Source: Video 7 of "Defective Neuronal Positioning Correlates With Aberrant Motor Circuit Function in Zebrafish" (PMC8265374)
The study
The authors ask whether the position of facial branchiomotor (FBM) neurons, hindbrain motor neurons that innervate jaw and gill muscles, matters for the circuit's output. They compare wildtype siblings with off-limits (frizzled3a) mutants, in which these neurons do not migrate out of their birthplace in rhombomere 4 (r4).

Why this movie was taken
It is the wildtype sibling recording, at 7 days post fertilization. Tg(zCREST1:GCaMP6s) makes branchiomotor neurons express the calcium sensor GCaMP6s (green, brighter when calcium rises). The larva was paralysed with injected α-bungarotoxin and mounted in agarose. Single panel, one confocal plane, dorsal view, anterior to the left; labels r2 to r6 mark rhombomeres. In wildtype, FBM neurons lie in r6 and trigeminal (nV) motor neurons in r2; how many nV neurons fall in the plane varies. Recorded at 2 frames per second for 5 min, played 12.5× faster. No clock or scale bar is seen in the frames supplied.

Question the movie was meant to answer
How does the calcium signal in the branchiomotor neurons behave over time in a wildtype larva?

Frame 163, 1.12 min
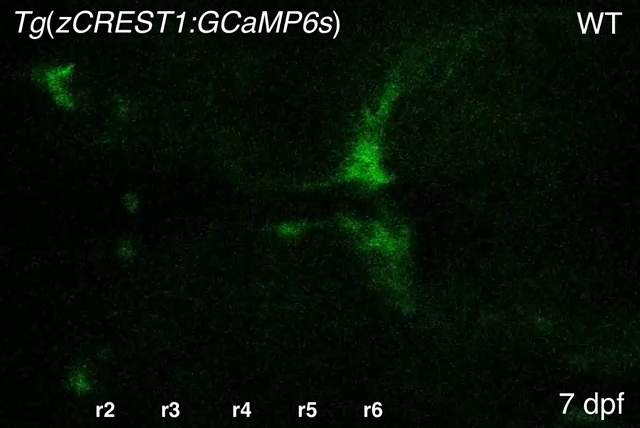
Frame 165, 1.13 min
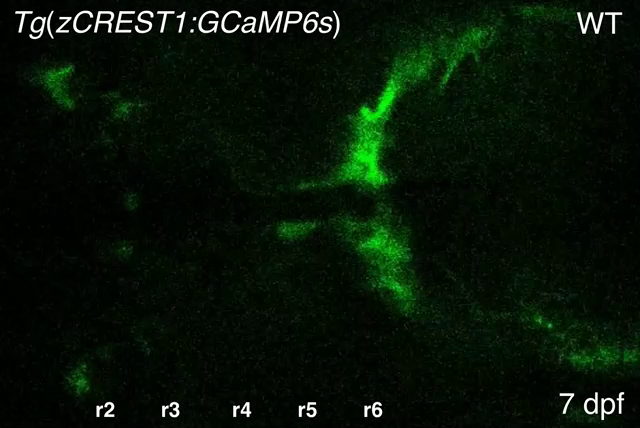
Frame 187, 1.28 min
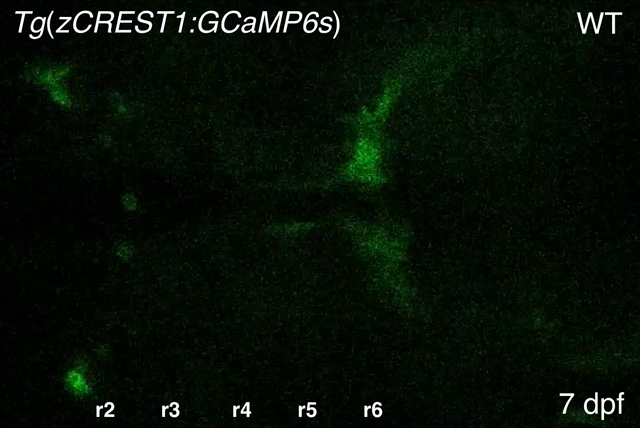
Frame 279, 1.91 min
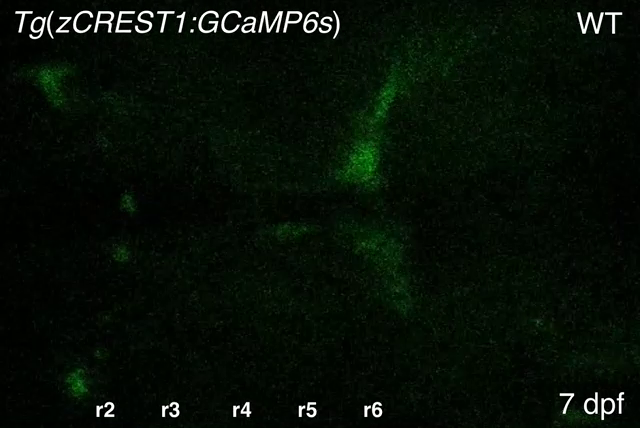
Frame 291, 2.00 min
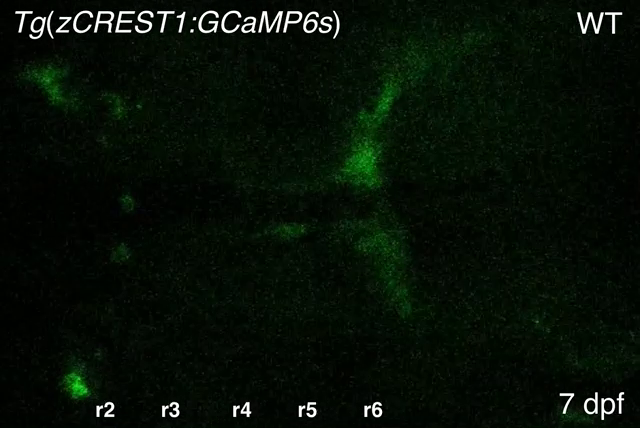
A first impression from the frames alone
Each FBM pool contains two populations whose calcium is separately timed, and their order can reverse. Frames: at 0.95-1.10 min the medial cells of both pools keep climbing while lateral cells and caudolateral strands empty. At 2.45-2.65 min the order is lateral, then medial, then lateral. At 0.50 and 1.13 min a lateral volley follows a medial rise. Both sides make the same switches. Inference: one graded command, or neurites simply filling before cell bodies, would give a fixed order. Partly separate premotor commands, perhaps to jaw-opening and gill-cover or gill muscles, fit better. The background treats the FBM neurons as one pool, and averaging the cluster would hide this. If position sorts these subgroups, failed migration could mix them.

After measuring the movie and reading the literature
Inner and outer face motor neurons fire separately
In one wildtype zebrafish larva, the inner and outer parts of a motor neuron cluster that the authors averaged as one pool had different calcium rhythms, and each part matched its mirror partner across the midline better than its own neighbour, although about half of the events involved both parts.

What cannot be settled comes first. The movie has one wildtype fish, no resolved single cells, no muscle labelling and no anatomical channel. Which neurons these are, and what drives them, stays untested.

What is seen is a split inside the r6 cluster. Outer part follows outer part across the midline (r=0.91) and inner follows inner (0.97), while neighbours on one side agree at 0.58 and 0.67. This ranking holds in four of four time segments, though narrowly on the left in the last. Blind factorization of each side alone recovers an inner and an outer factor that match across sides (0.98, 0.90); a third factor splits the inner part again, so the number two is not firm.

Event counts narrow the claim. Of 17 upstrokes, 8 involve both parts on both sides, 3 are outer-only, 2 inner-only and 4 mixed. From rest, none of 10 is inner-only. The clearest case is 0.95 min: the outer parts and the caudolateral arc rise by 16-36 baseline SD with the right inner part flat, then the inner parts climb while the outer parts empty. At 2.5-2.6 min the inner parts hold +117 against +28/+26 outside; at 4.72 min the outer parts are stronger. A fixed threshold ladder cannot give both, and a linear filter from outer to inner predicts poorly (R2 0.34-0.38, against 0.87 from the mirror side). A shared trigger with different adaptation is not excluded. The order does not freely reverse: episodes begin outer or joint, continue inner, and often end with a joint or outer volley.

The mutant does not repeat the full pattern. None of 8 events is outer-only; 6 of 6 small ones are inner-weighted and 2 of 2 large ones include everything, and residual mirror matching is weak (0.35, 0.39). One graded command would fit that fish. The arc-locked large volleys do reach unmigrated r4 cells, which are facial.

Identity is the main gap. The outer signal merges with an arc, and at 48 h a labelled tract leaves the lateral end of the r6 cluster (Fig 3A), so glossopharyngeal or vagal cells or processes are about as likely as facial ones.

The paper averaged each cluster and pooled the sides; Fig 7 and Supplementary Fig 7 show only pooled traces. It cites McArthur and Fetcho 2017 for facial neurons ordered by age and target, which I could not open. What is left as new is the timing difference within the averaged cluster, in one larva.

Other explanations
1. One shared command, cells differing in threshold or adaptation (about 15%). For: 8 of 17 joint events, 0 of 10 medial-only from rest, and the whole mutant recording fits it (6 of 6 small events medial-weighted, 0 of 8 lateral-only). Against: no pure threshold order holds in wildtype, since lateral fires without Rmed at frames 139-141 and medial dominates at 367-381. A nonlinear adapting model was not fitted.
2. Same cells, lateral neurites versus medial somata (about 12%). Against: similar decay (about 2-5 s) and cross-validated linear filters up to 20 s predict medial from lateral with R2 of only 0.34-0.38, versus 0.87 from the other side. For: strands carry much lateral signal, and compartmental calcium is not excluded.
3. Drift, focus, saturation, display (under 5%). XY drift of 3-15 px and falling baselines are real, but the result holds in each of four time segments; saturated pixels at most 4% per region; 4 near-duplicate pairs.
4. Lateral = IX/X motor neurons (about 40%); compatible with the best reading but not with 'two FBM populations'.
5. Medial = octavolateral efferents (about 10%): an untested lead. Rivals 4 and 5 concern identity, so they overlap with the best reading.

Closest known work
Nearest opened: PMC8265374 (source; opened). Same: this recording, bilateral synchrony, broad events. New here: the cluster it averages splits into medial and lateral compartments with different timing.
McArthur and Fetcho 2017: not found by checks, NOT opened; known only as cited in PMC8265374. FBM neurons are organized by age and target muscle, individual and group activity was recorded, and it was similar in migration mutants. It may already show separately timed subgroups; the main threat to novelty.
PMC4365483 (opened by search terms): cranial motor neuron subpopulations that differ in MDGA2A expression; no activity in the passages read.
PMC6947483 (opened by search terms): efferent suppression of lateral line hair cells during motor activity; bears only on the octavolateral rival and gave no cell positions.
PMC5116274 (abstract only): extraocular motor pools sorted by position in larval zebrafish; different nuclei.

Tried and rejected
Rejected as sufficient: one linear filter, different decay constants, saturation, duplicate frames, drift. 
Results against or not helping my reading: 8 of 17 events joint and 0 of 10 medial-only from rest; mutant residual matching only 0.35/0.39 and 0 of 8 lateral-only; mutant NMF with two factors matched across sides at 0.94/0.85 but with little difference in position, and three factors matched poorly; wildtype three-factor NMF split the medial part; the facial axon segment in r4 was too dim (r 0.24 medial, 0.28 lateral) and the rostral tract followed both parts (0.67, 0.52), so it does not identify the facial group. 
My first wording, 'lateral leads at all five onsets', is narrowed: by threshold detection most onsets from rest are joint, though lateral is the larger at several. The claim that failed migration removes the border is dropped: one mutant, eight events. The whole-field three-factor NMF had a background-dominated component and was replaced. The a check event table crashed and a check was truncated after about 4.7 min; a check gives the complete count.

